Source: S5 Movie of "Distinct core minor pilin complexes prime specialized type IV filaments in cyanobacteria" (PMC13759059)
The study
The authors delete genes for minor pilins, low-abundance subunits of type IV pili, in the unicellular cyanobacterium Synechocystis sp. PCC 6803, and compare the mutants' surface pili, motility, aggregation and DNA uptake.

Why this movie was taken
It is the ΔpilX1 example in a set of seven live-imaging movies (wild type and six minor pilin mutants). All strains carry the major pilin variant PilA1(T77C), whose added cysteine is labelled with the thiol-reactive dye Alexa Fluor 488 maleimide to show pili (green). Chlorophyll autofluorescence was recorded separately to show the cells (apparently the red channel; the paper does not state the display colours). Cells were immobilised on 2% agar pads and imaged by confocal microscopy. Single panel, labelled ΔpilX1, with a printed clock from 0 to 10 s. Images were taken at 0.5 frames per s (2 s apart) and play at 5x real time; the file repeats frames. Scale bar 5 µm.

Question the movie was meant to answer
How many pili do cells lacking PilX1 carry, how long are they, and does their number change over 10 s?

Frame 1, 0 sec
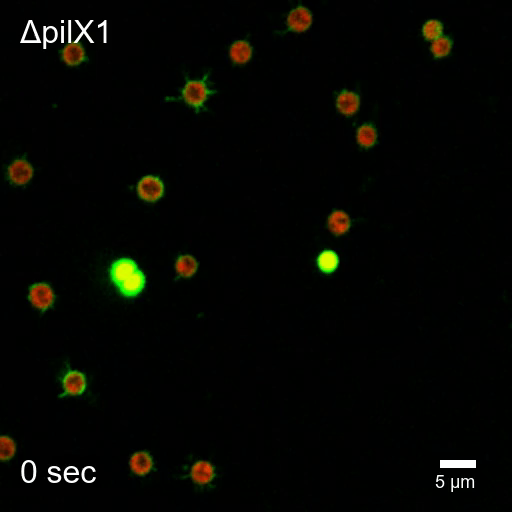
These Synechocystis cells are spherical cyanobacteria, about 3 µm across, whose thylakoids supply the chlorophyll signal filling each body. From work on this and other type IV pilus systems, the ATPase PilB1 drives polymerisation of PilA1 from an inner-membrane pool into a fibre that exits through an outer-membrane pore, and PilT1 drives its retraction, returning subunits to the pool. These cycles pull cells over surfaces and support DNA uptake. Minor pilins often help start assembly and may sit at the fibre tip (PMC12288463), so deleting pilX1 tests whether PilX1 is needed to build pili or for their extension and retraction.

Cells without PilX1 still assemble pili: labelled PilA1 fibres project from many of them. The number varies widely. The most heavily piliated cell bears six or seven fibres around its circumference, the longest about 2.5 µm, and a cell near the lower edge carries a similar number of mostly shorter, fainter ones, while others show one or two short stubs or almost none. Labelled material also rims most cells, probably unassembled PilA1, very short pili or other surface thiols. Three cells, two of them touching, are flooded with dye, probably because damaged envelopes let the maleimide reach internal thiols; they should not be counted as heavily piliated. A single frame cannot show whether the pili are dynamic, and pili outside the focal plane are missed.

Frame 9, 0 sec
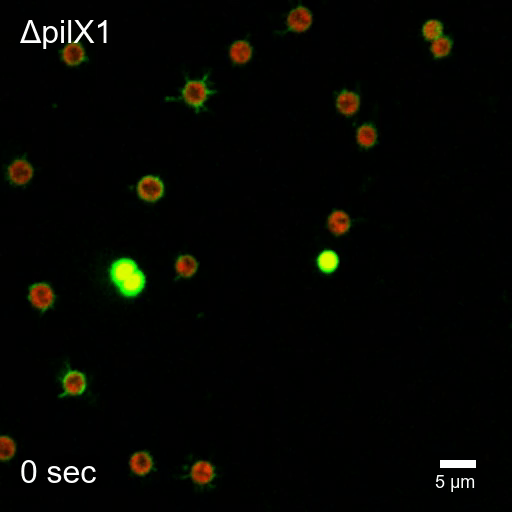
The ΔpilX1 cells cannot be said to have done anything here: the clock still reads 0 s and this is the same acquisition repeated, so the unchanged PilA1 fibres are not evidence that pili are static. The most heavily piliated cell keeps the same array, and its sparsely piliated neighbours keep the same stubs, because no biological time has passed.

The first real test comes with the next acquisition, 2 s later. In other type IV pilus systems, fibres commonly extend and retract at a few tenths of a micrometre to about 1 µm per second. At such rates, a 2 µm pilus could shorten markedly or disappear between two acquisitions, and short-lived pili could be missed altogether.

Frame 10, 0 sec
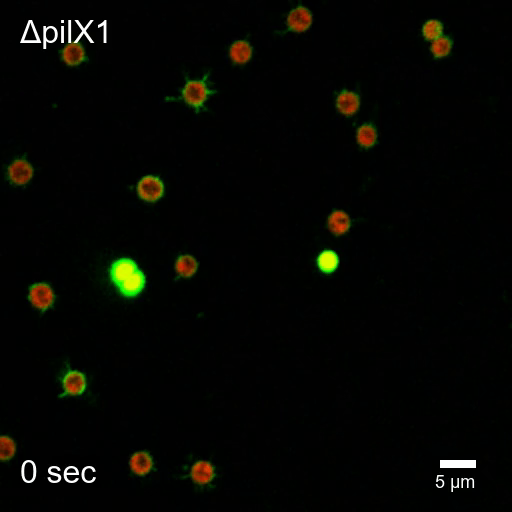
The ΔpilX1 cells have still had no time to act: the clock remains at 0 s and this is another repeat of the first acquisition, so every PilA1 fibre and stub is where it was. This says nothing about whether pili lacking PilX1 extend or retract.

The repeat does give a second look at the starting state. The short pilus on the small cell beside the dye-flooded pair, and the longest fibre on the most heavily piliated cell, are good ones to follow, because each stands apart from its neighbours and any change in length at 2 s should be readable. A faint labelled spot lies just off one cell that otherwise has only a rim; it could be part of a pilus crossing the focal plane or a shed fragment, and this single time point cannot separate the two.

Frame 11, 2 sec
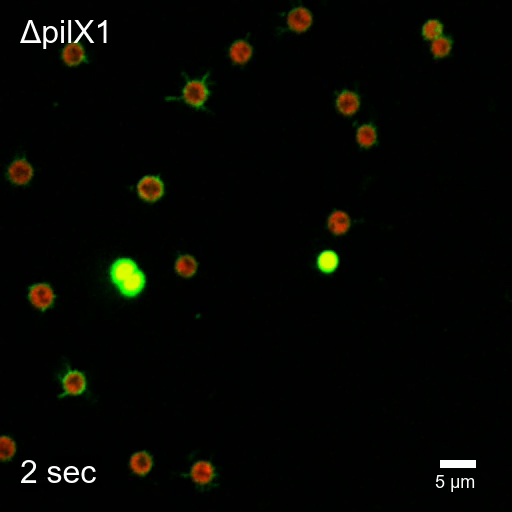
Pili on cells lacking PilX1 are changing within 2 s, so the surface array does not look frozen. On the small cell beside the dye-flooded pair, the short PilA1 fibre, roughly 1 µm long, is gone. The most heavily piliated cell has lost most of two short fibres, each about 1 µm: one on the side opposite its longest fibre and one on its lower flank. Another on its upper flank now stands out more clearly. A small cell near the lower edge loses a stub of about 0.7 µm as well. The longest fibre on the heavily piliated cell keeps its length of about 2.5 µm, so neighbouring pili on one cell appear to behave independently.

Retraction is the likeliest cause of the losses: clearing about 1 µm in 2 s needs at least about 0.5 µm/s, within the range known for type IV pili. If so, PilX1 is not strictly required for retraction, presumably PilT1-driven here. A fibre swinging out of the focal plane or breaking off could look the same, and the clearer fibre may have extended or swung into focus. The cell bodies stay put, so these changes produced no visible pulling.

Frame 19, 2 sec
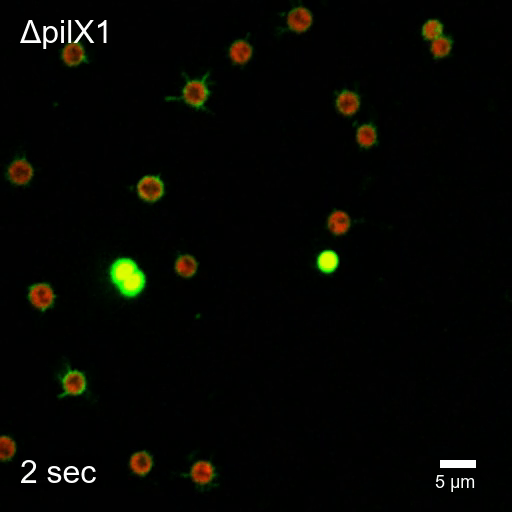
The ΔpilX1 cells have had no further time to act: the clock still reads 2 s and this is the same acquisition repeated, so the unchanged PilA1 fibres do not mean that extension or retraction has paused.

Where the small cell beside the dye-flooded pair carried its fibre, almost nothing now stands out beyond the ordinary labelled rim, which fits a pilus retracted to its base but would also fit one that broke or tilted out of the focal plane. The labelled specks lying several micrometres from any cell, possibly fragments shed earlier, were already there at 0 s, so they are not the lost fibre. No new loose fragment is readable near the cell, which gives breakage no positive support, although a fragment could have left the plane. The earlier inference that neighbouring pili behave independently is only tentative, since it rests on a single 2 s step. At 4 s, regrowth at the same site would favour a working extension machine without PilX1, and the longest fibre on the most heavily piliated cell will show whether some pili stay stable.

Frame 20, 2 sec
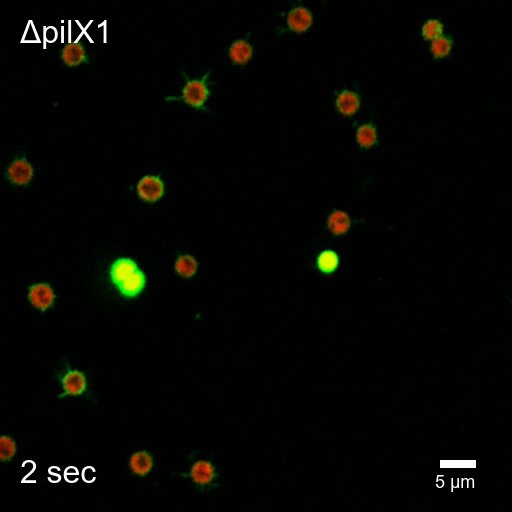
The ΔpilX1 cells have had no time to act: the clock still reads 2 s and this repeats the same acquisition, so the unchanged PilA1 fibres say nothing about whether pili are extending, retracting or paused.

The 2 s state does bear on the spot noted earlier beside the cell above the dye-flooded pair. It is still about 1 µm off the rim, with no labelled fibre visibly joining it to the cell, while a short stub stands on the opposite flank. A freely diffusing fragment would probably have drifted away within 2 s, so the spot is more likely tethered, perhaps as part of a pilus whose base lies out of focus, or stuck to the agar. If it is such a pilus, counts made in this single plane underestimate how many pili cells carry without PilX1.

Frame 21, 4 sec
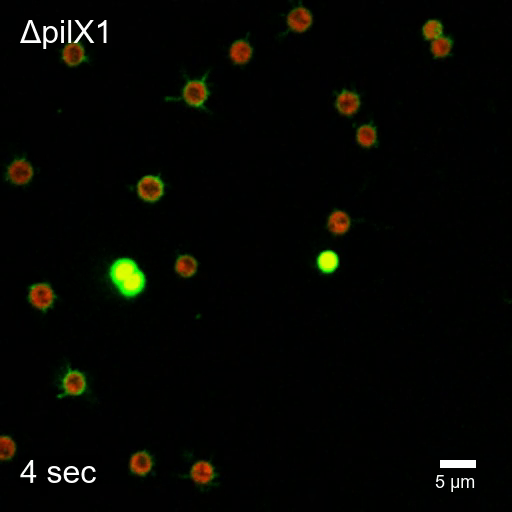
The ΔpilX1 cells keep most of their visible pili over these 2 s, with no clear extension or retraction. The most heavily piliated cell retains its longest PilA1 fibre, about 2.5 µm, and most of its neighbours. At the retraction speed suggested earlier, that fibre could have shortened by about 1 µm, so it is probably paused between cycles or held by the agar. The small cell beside the dye-flooded pair shows no regrowth where it lost its fibre, so new assembly without PilX1 is still undemonstrated, and the earlier loss remains only possible retraction.

On the cell with two prominent fibres below the dye-flooded pair, the fibres alter slightly in outline but not clearly in length, which bending or focus could explain. One isolated speck has moved about 1 µm, as a loose fragment would, while the spot beside the cell above the pair stays put, strengthening the case that it is tethered or stuck.

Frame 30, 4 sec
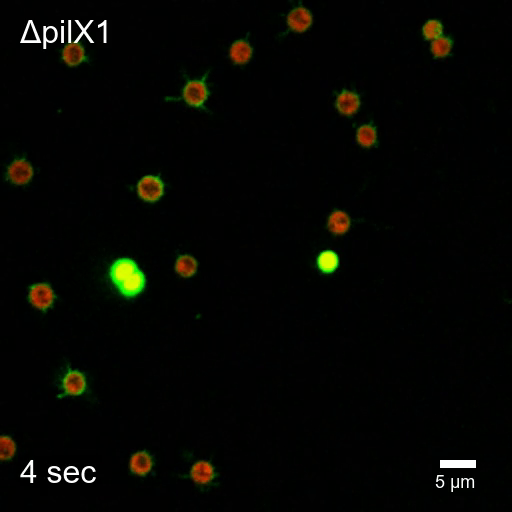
The ΔpilX1 cells have had no further time to act: the clock still reads 4 s and this is the same acquisition repeated, so the unchanged PilA1 fibres are not evidence of a pause.

The 4 s state does bear on pilus length. The cell just above the single dye-flooded cell shows a very faint labelled strand leaving its flank, then a gap, then another faint stretch roughly in line, ending about 5 to 6 µm from the rim. If both stretches belong to one pilus dipping out of the focal plane, a cell without PilX1 can build a fibre about twice as long as the longest clear one so far, about 2.5 µm, and that figure would be an underestimate. The outer stretch could equally be a detached fragment lying nearby. If the two stretches change together at 6 s, one continuous pilus becomes more likely.

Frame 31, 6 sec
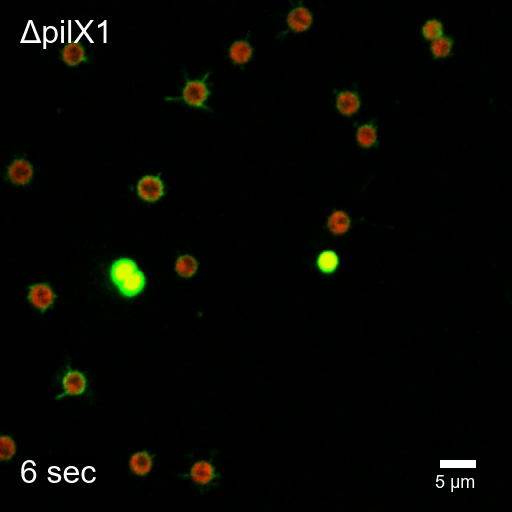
Over these 2 s, the ΔpilX1 cells neither clearly lose nor gain a prominent pilus, although a faint fibre becomes readable on the upper flank of the many-fibred cell near the lower edge. The main change is on the cell below the dye-flooded pair: the lower PilA1 fibre, kinked with a thickened tip at 4 s, now lies straighter, its tip about 0.3 µm farther out. Bending or tilting through the focal plane, probably thermal motion of a flexible fibre, would explain this, and the kink favours it. Slow extension, at about 0.15 µm/s, cannot be excluded, because the fibre also reaches farther than it did at 2 s, when it showed no kink.

The most heavily piliated cell has kept its longest fibre at about 2.5 µm through 6 s, so some pili probably pause for several seconds or are held by the agar. The small cell beside the pair still shows no regrowth at the lost site, leaving the early loss as the main hint of retraction. Beside the single dye-flooded cell, both stretches of the faint strand persist in line while a loose speck elsewhere drifts about 0.4 µm. The outer stretch is therefore probably tethered or stuck; one continuous, long pilus remains possible but unproven.

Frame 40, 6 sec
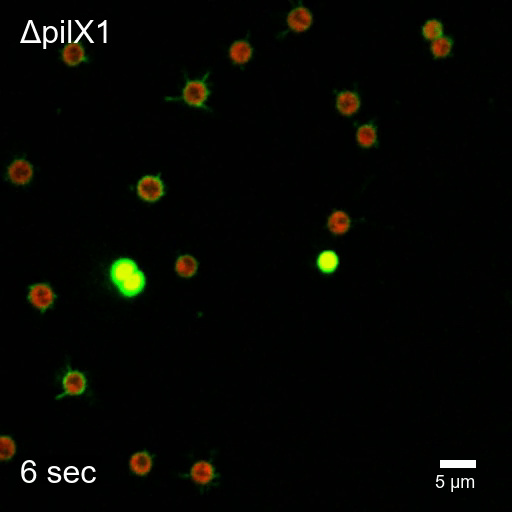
The ΔpilX1 cells have had no further time to act: the clock still reads 6 s and this is the same acquisition repeated, so the unchanged PilA1 fibres are not further evidence of a pause. The outer stretch of the faint strand above the single dye-flooded cell looks weaker, but within one acquisition that can only be compression, not shortening.

The 6 s state does bear on pilus number. The most heavily piliated cell still carries several distinct fibres, while the touching pair of unflooded cells, probably recent daughters, shows only short stubs. Because all these cells lack PilX1, its loss alone cannot explain the spread; differences in PilA1 supply, active assembly machines, shearing during labelling or the depth of the optical section could all contribute. Whether the sparse cells reflect a defect needs the wild-type distribution, which this movie does not contain.

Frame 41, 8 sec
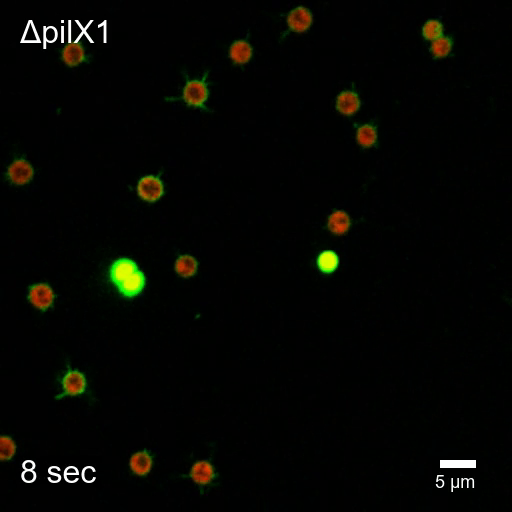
Cells without PilX1 now give their best hint of pilus extension. On the cell above the dye-flooded pair, the short PilA1 stub on the flank away from the tethered spot reaches roughly 0.6 µm farther out, as a thin fibre along much the same line. Growth would require about 0.3 µm/s, a plausible rate for PilB1-driven polymerisation in type IV pili. Tilting into the focal plane could look the same, so the case for PilX1-independent extension is stronger but not settled.

Elsewhere, two unflooded cells lie a few micrometres apart without touching. The upper of them loses a shoulder stub of about 1 µm that had held its place since 0 s, while a fibre at its top becomes clearer. This pairing fits independent pilus cycles, but also fibres swinging through focus. If the stub was retracted, it went at about 0.5 µm/s or faster, as the early losses would have. The most heavily piliated cell keeps its longest fibre at about 2.5 µm. Any turnover is therefore confined to a few pili, and no cell body is visibly pulled.

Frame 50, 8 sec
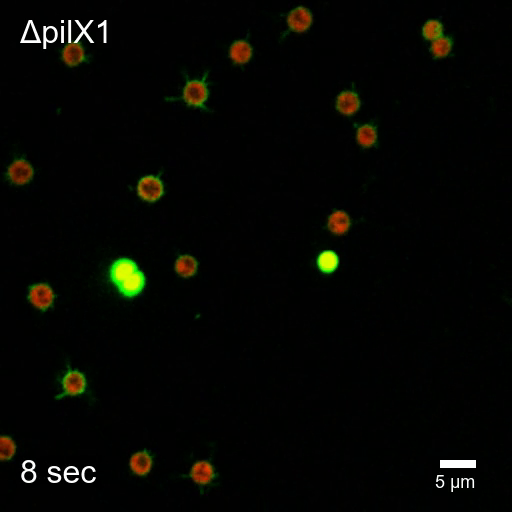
The ΔpilX1 cells have had no further time to act: the clock still reads 8 s and this is the same acquisition repeated. The fibre that appeared to lengthen on the cell above the dye-flooded pair keeps its reach, but that does not confirm extension or show that it has stopped.

The 8 s state does raise the question of where labelled subunits in a growing pilus would come from. In other bacteria, maleimide dyes mainly label pilins exposed outside the cell; retraction then returns labelled subunits to the membrane pool, making the cell fluoresce and later pili visible. If that holds here, a newly extended labelled fibre would probably contain recycled PilA1, and this cell's labelled rim could partly be that pool, though surface thiols would look similar. Pili built mostly from unlabelled PilA1 would be dim or missed, so sparse visible growth need not mean weak assembly without PilX1.

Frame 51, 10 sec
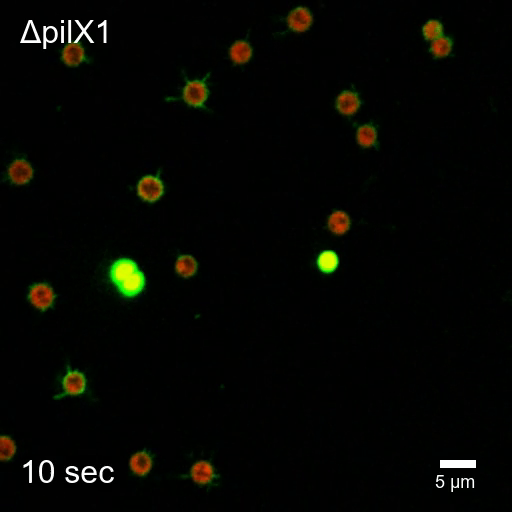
Pili without PilX1 mainly swing and flex over this last interval. On the cell above the dye-flooded pair, the PilA1 fibre that seemed to grow by 8 s keeps its reach but now stands more upright. Since it pivots, its earlier lengthening could have been a swing into the focal plane, so I would downgrade that hint of extension. The uppermost cell's lower fibre also shifts to a flatter angle, probably a flexible pilus moved by thermal motion.

One possible loss stands out: on the many-fibred cell near the lower edge, a fibre of about 1 µm, sharp on its lower flank at 8 s, is gone from that place. Retraction would need about 0.5 µm/s, but a fainter fibre now lies at a neighbouring angle, so a swing could explain it. On the cell below the dye-flooded pair, the lower fibre's tip stands about 0.2 µm farther out, by tilting or slow extension.

The small cell beside the pair shows no convincing regrowth. The most heavily piliated cell has kept its fibre of about 2.5 µm for 10 s, and most of its array since 2 s. PilX1 is therefore not essential for making pili, whose number per cell changes little after the first 2 s. Retraction and re-extension remain unproven: stalled motors, agar contact or unlabelled growth could each account for so little turnover.

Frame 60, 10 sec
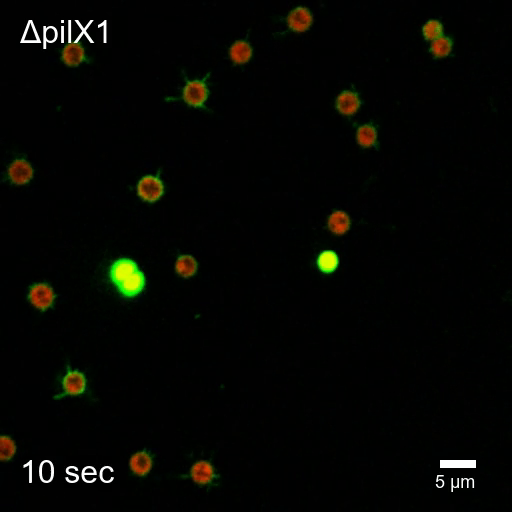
The ΔpilX1 cells have had no further time to act: the clock still reads 10 s and this is the same acquisition repeated, so the unchanged PilA1 fibres add no evidence of stalling.

The final state does help separate making pili from using them. Without PilX1, the most heavily piliated cell still holds several fibres, so other minor pilins probably suffice to start assembly, as partial redundancy would allow. PilX1 could still matter for a fibre's grip on surfaces, other cells or DNA, none of which is tested here. In Synechocystis, pilX1 is regulated much like pilA5-pilA6, and PilA5 is needed for DNA uptake but not motility; minor pilin sets have been proposed to form different tip complexes (PMC12288463). The spot beside the cell above the dye-flooded pair is still about 1 µm off the rim, which favours a tethered or stuck object over a free fragment.

The small change in pilus number after the first 2 s applies only to labelled fibres in this optical plane. Six samples 2 s apart could miss faster cycles, and only the wild-type movie can show whether this turnover is unusually low.

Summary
Synechocystis cells build type IV pili from PilA1. From other work, PilB1 drives extension and PilT1 drives retraction, while minor pilins help start assembly (PMC12288463). Here, cells without PilX1 already carried labelled pili at 0 s, so PilX1 is not essential for making them.

Most of the clear losses came between 0 and 2 s. The most heavily piliated cell went from six or seven readable fibres to four or five, the small cell beside the dye-flooded pair lost its roughly 1 µm fibre, and a third cell lost a shorter stub. Later, one cell lost a stub of about 1 µm between 6 and 8 s, and a fibre of about 1 µm left its place on another between 8 and 10 s. Retraction is plausible, but breakage or movement out of focus could look the same. From 2 to 10 s the most heavily piliated cell kept its array, including a fibre that stayed at about 2.5 µm throughout, and the small cell showed no regrowth at the lost site.

Elsewhere, pili bent and pivoted. On the cell above the pair, a fibre reached about 0.6 µm farther by 8 s and stood more upright at 10 s, so a swing into focus may explain its apparent growth. No cell was visibly pulled.

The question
The movie answers this partly. Most unflooded cells lacking PilX1 show zero to four readable pili in this plane; the two richest show about six or seven at 0 s. Most visible pili are about 1 µm or shorter, several reach 1.5 to 2 µm, and the longest clear one is about 2.5 µm. One faint, broken strand may reach 5 to 6 µm.

Number drops on at least three cells between 0 and 2 s and changes little from 2 to 10 s. Single-plane imaging and 2 s sampling leave true counts and cycling rates unresolved. The companion wild-type example has strands more than 10 µm long and roughly five times as many labelled objects lying away from cells, so pili without PilX1 could be shorter or shed less. That is one field per strain, possibly labelled or displayed differently, and cannot establish a defect.

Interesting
1. Visible losses are most frequent in the first interval, though single ones follow at 6 to 8 s and 8 to 10 s. Laser exposure might stall the motors or break fibres, or early focus settling might mimic loss. Confidence is low, with only one first interval and a handful of events. Varying the laser dose, delaying the first exposure and taking fast z-stacks, with ΔpilT1 as a control, would separate these.

2. On the cell below the dye-flooded pair, the lower fibre's tip moves outward by roughly 0.6 µm over 10 s, mostly after 4 s, and never returns. Straightening and tilting could explain part of this; the whole course could also be slow extension, averaging about 0.06 µm/s. Confidence is low to moderate. Three-dimensional tracking of contour length, compared with ΔpilB1 cells, would test it.

3. Pilus number differs widely among cells of one genotype. Unequal PilA1 supply, motor activity or shearing could cause this. I am confident of the variation in this plane, not of its cause. Whole-cell counts after gentle labelling, alongside single-cell PilA1 reporters and wild type, would help.

